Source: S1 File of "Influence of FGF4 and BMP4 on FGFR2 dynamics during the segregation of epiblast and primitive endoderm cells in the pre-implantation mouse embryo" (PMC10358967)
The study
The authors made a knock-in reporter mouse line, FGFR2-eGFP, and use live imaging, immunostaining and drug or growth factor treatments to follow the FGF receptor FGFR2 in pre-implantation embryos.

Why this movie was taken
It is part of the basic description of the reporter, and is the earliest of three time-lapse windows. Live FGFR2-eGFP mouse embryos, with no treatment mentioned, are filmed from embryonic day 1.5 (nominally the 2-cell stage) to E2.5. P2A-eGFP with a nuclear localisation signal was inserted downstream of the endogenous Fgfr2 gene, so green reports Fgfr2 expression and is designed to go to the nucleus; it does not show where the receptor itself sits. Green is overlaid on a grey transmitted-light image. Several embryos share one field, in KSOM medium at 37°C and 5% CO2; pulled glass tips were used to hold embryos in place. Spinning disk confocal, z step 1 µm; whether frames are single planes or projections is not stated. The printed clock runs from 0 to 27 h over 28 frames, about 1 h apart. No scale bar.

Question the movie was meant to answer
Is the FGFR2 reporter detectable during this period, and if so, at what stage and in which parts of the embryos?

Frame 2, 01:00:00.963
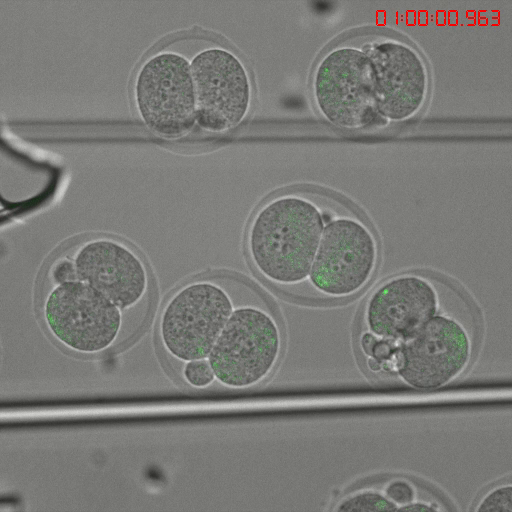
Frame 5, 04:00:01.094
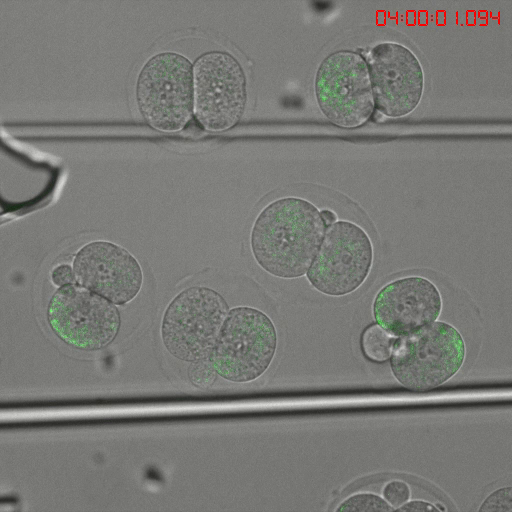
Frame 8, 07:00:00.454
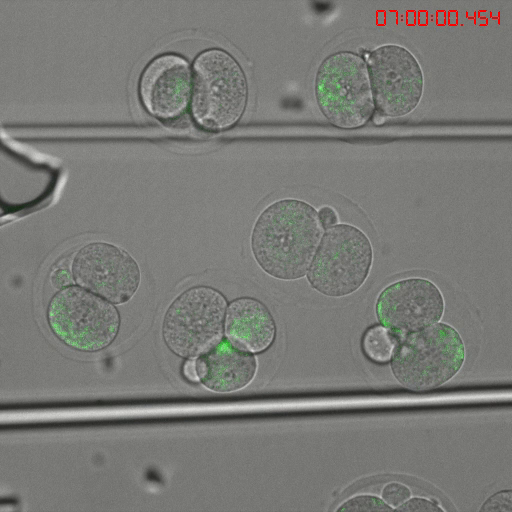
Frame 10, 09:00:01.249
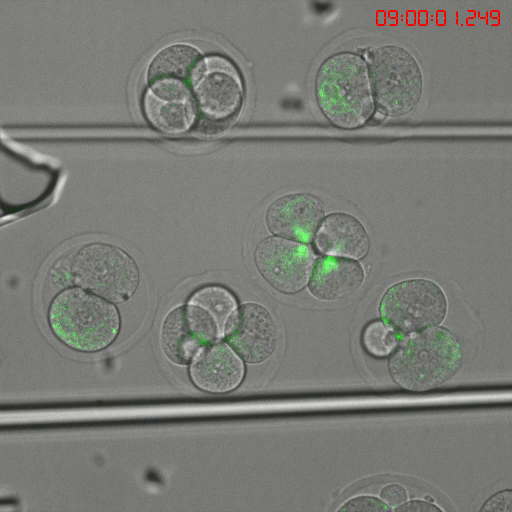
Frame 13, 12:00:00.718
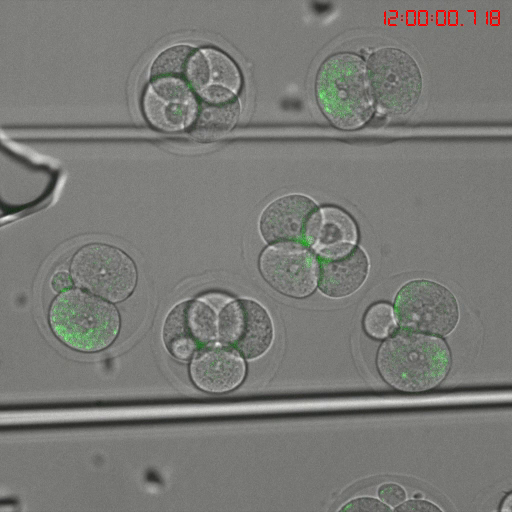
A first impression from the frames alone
The sister with more cytoplasmic signal divides first in all four out-of-step pairs. Seen: the signal-richer sister divides first below centre (by frame 8), beside the swollen sphere (frames 17-18) and in the upper-right embryo (frame 21). The upper-left embryo agrees more weakly, because its first-dividing left cell is only faintly richer in frames 5-6. The notes record asynchrony and signal asymmetry separately but never connect them. Inference: the signal could mark unequal inheritance of metabolically active organelles, or the sister further along in G2. Four of four would happen by chance about once in 16, so this is a lead only. The leftmost embryo, where the rich cell never divides, is uninformative about order.

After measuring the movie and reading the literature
Greener sister cell divides first, four of four
In this one movie of two-cell mouse embryos, the sister cell with more faint green cytoplasm divided first in 4 of the 4 pairs that divided out of step, but four pairs seen in what looks like a single moving optical slice cannot show that the signal predicts or drives division.

What could not be tested comes first: there is no whole-volume signal, no wild-type embryo and no second set of two-cell embryos, so neither cause nor generality is tested here.

Six two-cell embryos can be followed. Four divide with sisters 2-3 h apart, one divides both within an hour, and one never divides. In 4 of 4 out-of-step pairs the first divider is greener, in 50 of 50 frames before its division and at four outline sizes. The upper-left pair, thought weak, is dim but clearly unequal: 1.2 against 0.4 at frame 2, 4.6 against 0.8 at frame 6. The sphere pair is nearly equal around frame 6. The observation stands, for four pairs.

What it means is less secure. The green appears to come from one optical slice, which I infer. An embryo's green nearly triples and falls back within two hours, 18.7, 49.3, 16.6, and daughters outside the plane look empty. In the synchronous embryo the richer sister swaps between frames 4 and 5 as focus shifts. Green is also clipped to zero at display, inflating ratios for dim cells.

Cell-cycle phase is a partial rival. Late sisters brighten before their own division, and aligning cells to their last undivided frame cuts the upper-right ratio from about 8 to 2.2. But with neighbour overlap reduced, all four aligned ratios remain 2.2-4.5, so phase alone is not enough. This counts against my coincidence reading only in part: it shows the sister difference is lasting, not that it sets timing.

Signal is no general accelerator. Among the six embryos greener ones tend to divide later (rho 0.77 at frames 5-6, exact p 0.051, but 0.2 at frame 2), and the most unequal pair never divides. Poor embryo health could hide a within-pair effect.

Four matches of four occur by chance once in 16, or once in 8 counting either direction, and the idea came after looking. I judge coincidence most likely (65%), phase 15%, real organelle inheritance near 10%.

The paper says only that nuclear eGFP appears at the late 8-cell stage. Fig 1 starts at E2.5 and Fig 4 at E3.5; S1 Fig is the plasmid. Dark nuclei make autofluorescence likely, but this is inferred. The nearest opened paper shows unequal mitochondrial inheritance after Drp1 depletion; the match with division order is what remains unreported in what I searched. Whole-volume imaging of many wild-type embryos, scored blind, would settle it.

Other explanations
1. Cell-cycle phase: cells brighten or gather signal near mitosis, so the sister ahead looks richer. About 15% as main cause.
- For: second sisters rise before their own division (below-centre 1.9 to 5.4 over f7-f9, upper-right 2.0 to 7.1 over f19-f22). Alignment shrinks the upper-right ratio from about 8 to 2.2.
- Against: with smaller ROIs all four aligned ratios at the last undivided frame stay 2.2-4.5, and none of the last four aligned hours falls below 1.4. Asymmetry exists many hours before division while lags are 2-3 h. The low full-size value for below-centre (1.2-1.6) came partly from neighbour overlap.

2. Unequal inheritance of active organelles that speeds division. About 10%.
- For: persistent sister difference, surviving phase alignment; Drp1-depleted zygotes show unequal mitochondrial inheritance (PMC12339001).
- Against: that paper describes normal partitioning as even; greener embryos here divide later; leftmost never divides.

3. Optical depth alone. About 7%.
- For: strong one-hour jumps in total green; centre pair flips.
- Against: sign stable in four pairs through the focus drift; large gap at similar rims in leftmost.

4. Real Fgfr2 reporter expression. Below 3%.
- Against: nuclei are dark although the construct carries a 3xSV40 NLS; the paper first sees nuclear eGFP at the late 8-cell stage.

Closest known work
Nearest: PMC12339001 (opened). Drp1-depleted mouse zygotes pass mitochondria unequally to the two blastomeres, with biased ATP and 2-cell arrest. Same: unequal cytoplasm between sisters. Differs: an induced defect; normal partition is described as even; passages read do not relate the richer sister to order of the second division. Left as new: only the 4-of-4 match between faint green cytoplasm and division order.

PMC13098151 (opened): ooplasm regions with mitochondrial and endomembrane signatures. Differs: concerns epiblast imbalance, not fluorescence or division order.

PMC11741683 (opened) and PMC5557898 (opened): sister blastomeres differ in molecules or potency; the latter finds cleavage behaviour of twin and co-twin indistinguishable over 1,210 pairs. No fluorescence-to-order link in the passages read.

PMC12835920 (opened): label-free imaging at 405 nm (NAD(P)H, 2-cell to blastocyst) and 488 nm (FAD, oocytes). Supports autofluorescence as a possible source; no sister order in the passages read.

PMC9337984 (opened): polar-body-attached blastomere differs in fate; no division-order result in the passages read.

PMC5563281 (not opened; abstract only): raising AurkC in one 2-cell blastomere speeds its division. Shows sister timing can differ by molecular content; no endogenous fluorescence.

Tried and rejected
- Focus as sole cause: rim brightness used as proxy does not consistently favour the richer sister; leftmost stays unequal at similar rims. The proxy is crude and depth cannot be excluded as a contributor.
- ROI placement: only sphere is sensitive in the jitter test: f6 5th percentile 0.90, and f16 and f3 low at 1.27 and 1.49. First ellipses for leftmost and centre were misplaced and corrected.
- Phase as sole cause: narrows the upper-right gap but leaves all four. The late sphere ROI was re-placed for that test.
- General rule 'more signal, sooner': not supported between embryos.
- 4- to 8-cell order was not scored, because daughters overlap and leave the green slice.
- Other movies: no 2-cell stage.
- Literature: searches 21-25, 31-33, 36, 37 found no report of the association, within openly licensed titles and abstracts.

